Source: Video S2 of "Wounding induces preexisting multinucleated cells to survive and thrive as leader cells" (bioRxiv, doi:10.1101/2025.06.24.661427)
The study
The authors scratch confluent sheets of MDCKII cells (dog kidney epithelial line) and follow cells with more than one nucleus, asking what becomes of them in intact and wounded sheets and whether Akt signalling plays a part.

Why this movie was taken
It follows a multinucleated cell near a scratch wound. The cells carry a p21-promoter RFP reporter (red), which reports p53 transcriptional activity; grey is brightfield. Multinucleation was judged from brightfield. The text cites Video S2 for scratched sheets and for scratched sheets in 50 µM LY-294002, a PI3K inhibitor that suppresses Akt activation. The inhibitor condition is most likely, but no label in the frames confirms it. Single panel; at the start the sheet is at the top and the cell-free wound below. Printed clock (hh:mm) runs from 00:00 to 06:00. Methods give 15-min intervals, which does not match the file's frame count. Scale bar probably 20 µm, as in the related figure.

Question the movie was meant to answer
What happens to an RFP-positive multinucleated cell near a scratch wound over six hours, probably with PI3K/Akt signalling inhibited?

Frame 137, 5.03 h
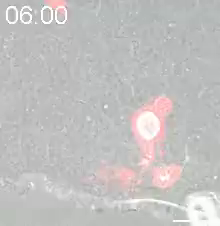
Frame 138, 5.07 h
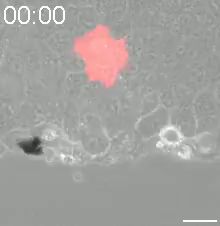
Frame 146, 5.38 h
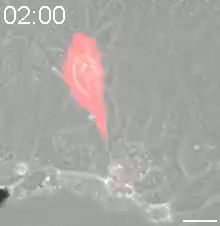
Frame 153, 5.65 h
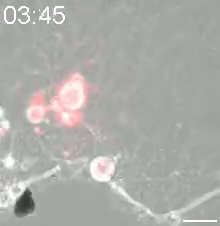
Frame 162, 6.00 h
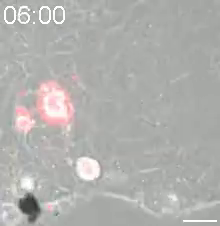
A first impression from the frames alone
Two reporter-positive cells in line with a thin strand bleb within the same 15-30 minutes. Frames: by 02:00 the strong reporter has drawn out a long thin tip that points at a marginal patch where RFP was not evident at 01:30. Both then bleb by 02:15-02:30; the marginal cell ends as a smooth sphere and the strong one as a corpse. Most other neighbours stay spread. Inference: they could be sisters or incompletely divided partners joined by a bridge, could share a death signal or pull, or RFP could have passed between them. Coincidence under a common drug timer, and rounding that merely concentrates pre-existing weak RFP, are the main alternatives.

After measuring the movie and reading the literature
Two cells die together; no link shown
In one of three inhibitor-treated recordings, a bright reporter cell and a fainter cell at the wound edge in line with it begin to break up about 15 minutes apart, but no join between them is resolved, other cells about 80-120 micrometres apart also die within about half an hour of each other, and the faint red signal may simply have been too dim to display earlier.

Not testable here: raw RFP, membrane continuity, lineage, and a field-wide death rate. Cause is therefore untested; what follows concerns one pair of cells.

Multinucleated cells near a scratch wound usually survive, but die more often when PI3K/Akt is inhibited. In the third inhibited recording (title card) a bright reporter cell tapers toward the wound, and a cell just beyond its tip becomes faintly red. Both then bleb.

Seen: the tip advances toward the marginal site between 01:30 and 02:00, and brightfield texture rises at the marginal site at 01:45 and in the bright cell at 02:00, with a flat control patch. The marginal cell is first by about one 15-min frame, the reverse of what a signal from the dying bright cell would give.

The red is less secure. Marginal red is zero until 01:00, near the codec step at 01:15-01:30, then 5600-9300, about 3-4% of the clipped bright cell. The rise after appearance counts against a purely constant signal. But Video S3, which shows raw RFP beside the overlay, proves that weakly positive cells vanish in the overlay, and Fig. S3C shows a continuous RFP tail. A flat dim cell could stay invisible until it rounds.

No bridge is resolved: low block-coded red spans tip and patch in one frame, and the next has a gap of about 10 um. The paper shows basal protrusions running beneath neighbours, so some marginal red may belong to the bright cell itself. The final body is cell-sized and generally less red at matched brightness, though this colour test weakens at one grey range.

Close timing is not special to this pair, nor universal. Of five strong-reporter deaths examined, three have another death within about 30 min; only one has an aligned tip. In recording 1 a body about 80 um away changes in the same frame. In unwounded, untreated Video S1, two cells about 95-120 um away die within about 30 min. Recording 2 and the second S1 death have no such partner; in recording 2 the bright cell also reached toward the margin. These comparisons show that a strand is not needed for close timing; they do not prove independence, and their cells are farther apart than this pair.

The paper scores deaths one cell at a time; Fig. 2F is a different recording, and Fig. 4 does not show this experiment. The nearest known result is correlated death of sister cells under drug; apoptosis-induced apoptosis is also known. What is left as new is one aligned pair. Best reading, at about 55%: two deaths without a physical link, with weak RFP revealed by rounding. Coupling is unsupported, not excluded.

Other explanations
(1) Part of the marginal red is the end of the strong cell's own basal protrusion. About 18%. For: such protrusions under neighbours in Fig. S2A-C, toward the wound in Video S3; low red joins tip and patch at 01:45; in inhibited recording 2 the dying cell leaves red pieces by the margin that round up. Against: cell-sized object (14-20 um) with its own blebbing; at matched grey (200-225) its red is 14-25 levels at f149-154 against 37-39 in the strong cell's remains. Counter-evidence: at grey 170-200 the gap narrows, to 36.0 against 38.5 at f153, so this colour test is weak where few pixels remain.
(2) Sisters or incompletely divided partners. About 10%. For: sister death times correlate under drug (PMC6303304). Against: no lineage, no resolved bridge, display RFP differs >20-fold.
(3) Causal coupling by pull, death signal or RFP transfer. About 10%. For: timing, alignment, rise of red at 01:45. Against: marginal cell leads; gap at 02:00; in recording 2 the strong cell also extends toward the margin and dies with no marginal partner seen (1 of 2 such extensions has a partner). A signal from the marginal cell to the strong one is not excluded.
(4) The event itself an overlay/codec artefact. About 3%. Against: brightfield change is independent of red. Codec blocks do limit the 01:45 'join'.
Remainder: unresolved mixtures.

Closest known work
Nearest: PMC6303304 (opened, passages): time-to-death of sister leukaemia cells is strongly correlated after drug. Same: two cells dying close in time under a drug. Differs: known lineage, many pairs, non-adherent cells.
PMC3779319 (opened, passages): apoptotic cells induce apoptosis through TNF/JNK in fly discs; TNF needed for coordinated death in mouse hair follicles. Same: one death causing another. Differs: genetic proof, tissue, no strand.
PMC12528690 (opened, passages): retracting apoptotic cells leave a footprint rounding into vesicles of about 2 um. Differs: object here 14-20 um.
PMC11472926 (abstract opening only): clustered apoptosis in fly epidermis with reduced endocytosis and EGFR signalling. PMC8590049 (abstract opening only): dying cells protect neighbours, opposite sign.
Left as new: only one unexplained aligned pair in inhibitor-treated MDCKII; no mechanism.

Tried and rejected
Continuous bridge in unthresholded red: one block-coded frame, then a gap. Rise in integrated marginal RFP: rises from zero, undecidable because the overlay hides weak RFP. Later red specks at f150, f155, f159-160 as unconnected cells reddening: one-frame speck or debris, not used. Texture timing repeated in recording 1 and Video S1: the 'strong' column for S1 is invalid because the box missed the cell, so strong-cell timing in S1 is by eye; S1 frames 32 and 43 are focus/contrast jumps (quiet box also rises), not used. In recording 1, textures at the strong cell and a margin site already rise slightly at 02:30-02:45, so the 03:15 onset is approximate, and that margin site is not counted as a death. My first filing gave S1 distances of 45 and 70 um; remeasured, they are about 95-105 and 115-120 um. Sphere/marginal boxes after f147 are hand-placed. No coincidence probability computed: too few deaths.

